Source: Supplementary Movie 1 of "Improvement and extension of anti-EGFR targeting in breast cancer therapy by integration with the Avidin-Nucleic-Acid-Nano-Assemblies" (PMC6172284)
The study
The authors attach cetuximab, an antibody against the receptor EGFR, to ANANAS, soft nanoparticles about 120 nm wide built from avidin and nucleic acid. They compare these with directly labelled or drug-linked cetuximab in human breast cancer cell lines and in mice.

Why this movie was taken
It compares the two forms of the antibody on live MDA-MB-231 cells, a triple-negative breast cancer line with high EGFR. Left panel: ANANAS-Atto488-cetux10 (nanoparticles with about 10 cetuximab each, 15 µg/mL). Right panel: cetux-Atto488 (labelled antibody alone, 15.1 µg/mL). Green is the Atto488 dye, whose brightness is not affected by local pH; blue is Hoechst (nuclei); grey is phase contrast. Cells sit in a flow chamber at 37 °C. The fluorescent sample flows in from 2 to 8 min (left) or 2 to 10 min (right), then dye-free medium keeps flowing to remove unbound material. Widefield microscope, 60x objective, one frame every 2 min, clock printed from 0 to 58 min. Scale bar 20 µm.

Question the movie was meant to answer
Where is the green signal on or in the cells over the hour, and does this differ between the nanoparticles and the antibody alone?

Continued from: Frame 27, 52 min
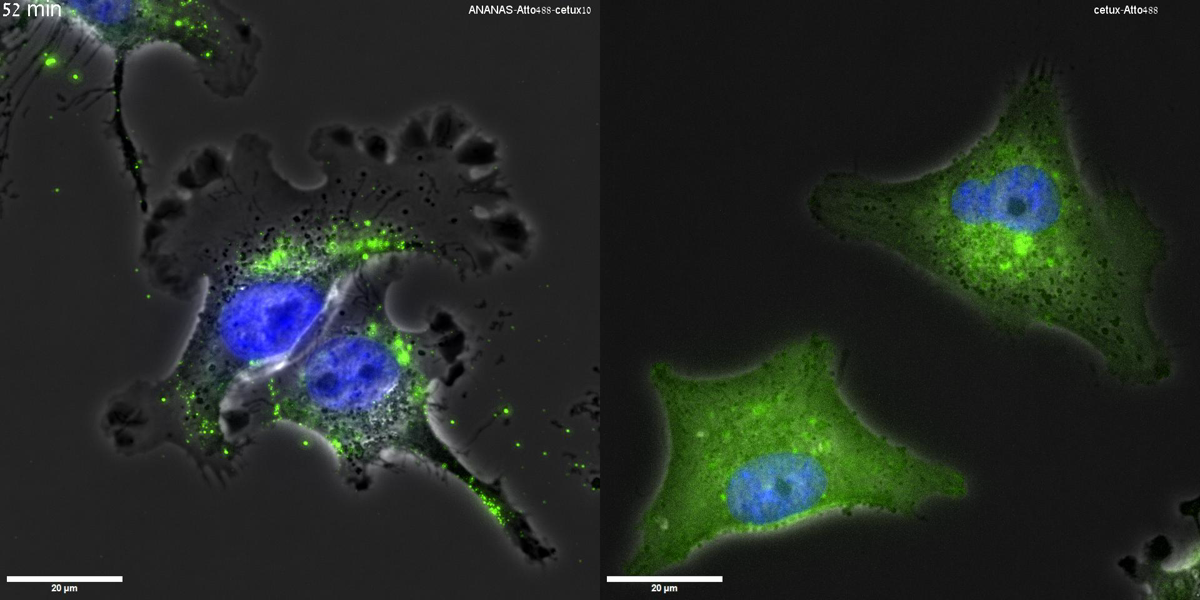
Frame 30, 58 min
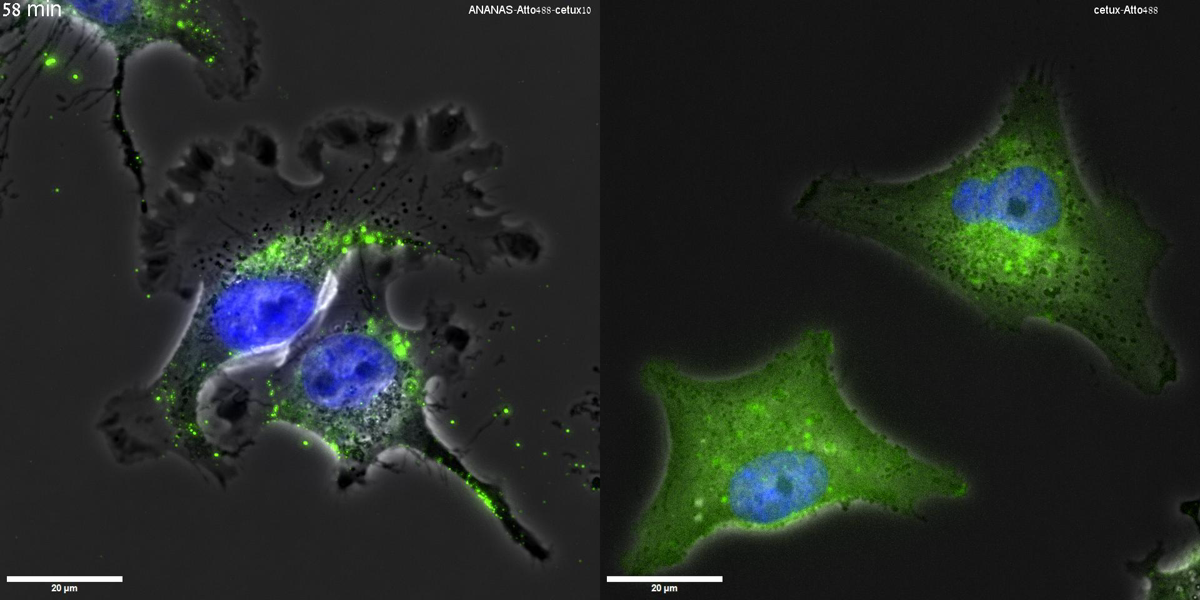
Both forms of cetuximab end the hour largely cell-associated, and each probably has an endosomal share. In the upper antibody cell, the large juxtanuclear spot gives way after 54 min to a broad crescent of smaller granules, so endosomes there probably split, disperse or shift focus, while the zone as a whole stays concentrated against the nucleus. Its outer lamella keeps a dim, smooth signal. The lower cell's sharp puncta increase again, by nearly half since 52 min, over a membrane-like background, so both cells show granular cargo and differ in degree. Two phase-bright vacuoles from its lower corner have moved inward, again without clear dye enrichment.

Nanoparticles remain clustered beside the nuclei. The larger cell's left patch becomes finer-grained and spreads among the perinuclear organelles, which may favour endosomes over surface clusters. Its nuclear outline shrinks by about a tenth and the halo between the cells brightens, so the cell body is probably thickening. Rings outline some spots, notably one beside the smaller cell's nucleus; such rings have been present since washout and grow as the body thickens, so defocused clusters lying high in or on the cell are likelier than particle-lined vesicles. Between the cells, a rounded lamella expands nearly particle-free, while the tail cluster persists but slips about 2 µm toward the cell body.

Multivalency thus accompanies concentrated, punctate cargo, whereas free antibody remains more dispersed. Surface and internal fractions remain unresolved.

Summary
Cetuximab blocks EGFR's ligand site. Free antibody can bridge two receptors at most, while a ten-antibody particle could hold many. Both forms flooded the medium by 2 min; particles were in place on cells by 8 min and free antibody by 10 min, when each wash cleared the medium. Nanoparticles appeared as separate puncta over lamellae and tails. Free antibody covered whole cells, with an early juxtanuclear excess in the upper cell and a bright perinuclear rim in the lower one.

The larger cell's lamellar particles crept inward from the start of washing, condensed into patches by 28 min, and moved in again at 36–44 min to lie beside the nucleus. The ruffled lamella meanwhile grew outward nearly particle-free. Tail particles stayed in the tail.

Free antibody's early perinuclear excess faded as the upper cell spread, to a minimum near 32 min. From about 40 min it returned as granules, and puncta increased in the lower cell too. Cells remained spread and motile, so neither form stopped protrusion.

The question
Partly answered. The patterns clearly differ. At 12 min nanoparticles are peripheral puncta, whereas antibody is membrane-like across the cell. By 44 min particles form patches; the share of their signal within 5 µm of a nucleus rises from about 43% at 10 min to 55% at 58 min, with some left at the larger cell's lower margin and in the smaller cell's tail. Free antibody remains largely diffuse at 58 min, with granules beside the upper cell's nucleus and scattered puncta in the lower cell. This suggests some uptake of both, with nanoparticle cargo more concentrated. The study's later movie of these same antibody-treated cells shows the granules growing into large perinuclear vesicles over hours, which supports endosomal uptake. In its control movie, particles without cetuximab hardly stay on the cells. In other cells, cetuximab alone drives little EGFR uptake and crosslinking drives more (PMC6970994). Widefield cannot separate surface from internal signal, so internalised fractions and rates remain unknown. Few cells, unequal particle and antibody numbers, and display scaling prevent quantitative comparison.

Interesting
First, in the larger cell three things move at once between 12 and 58 min, relative to fixed substrate particles: the lamella advances about 5–8 µm, the nucleus shifts about 8 µm, and the particle patches move about 3 µm (left) and 7 µm (near the gap). The particles' retreat from the edge is therefore partly real movement and partly the cell advancing around them. I am fairly confident. Tracking with actin and Rab5 markers and an acid wash would separate surface flow from endosomal transport.

Second, the upper antibody cell's centre is about three times brighter than its lamella at both 10 and 58 min, and less than twice at 32 min, when the cell is most spread. Cell thickness probably sets much of this ratio, so a bright centre alone is poor evidence for uptake; the late granularity is better evidence. A membrane dye or confocal sections would test this. Confidence is good.

Third, a phase-bright ring beside the lower antibody cell's nucleus is visible at 0 min and can be followed to its later position, so antibody did not create it. From 42 min, by contrast, new phase-bright, dye-poor vacuoles arise at that cell's margin and move inward, probably macropinosomes filled with washed medium. Confidence is moderate. Dextran in the wash medium and LAMP1 imaging could test both.

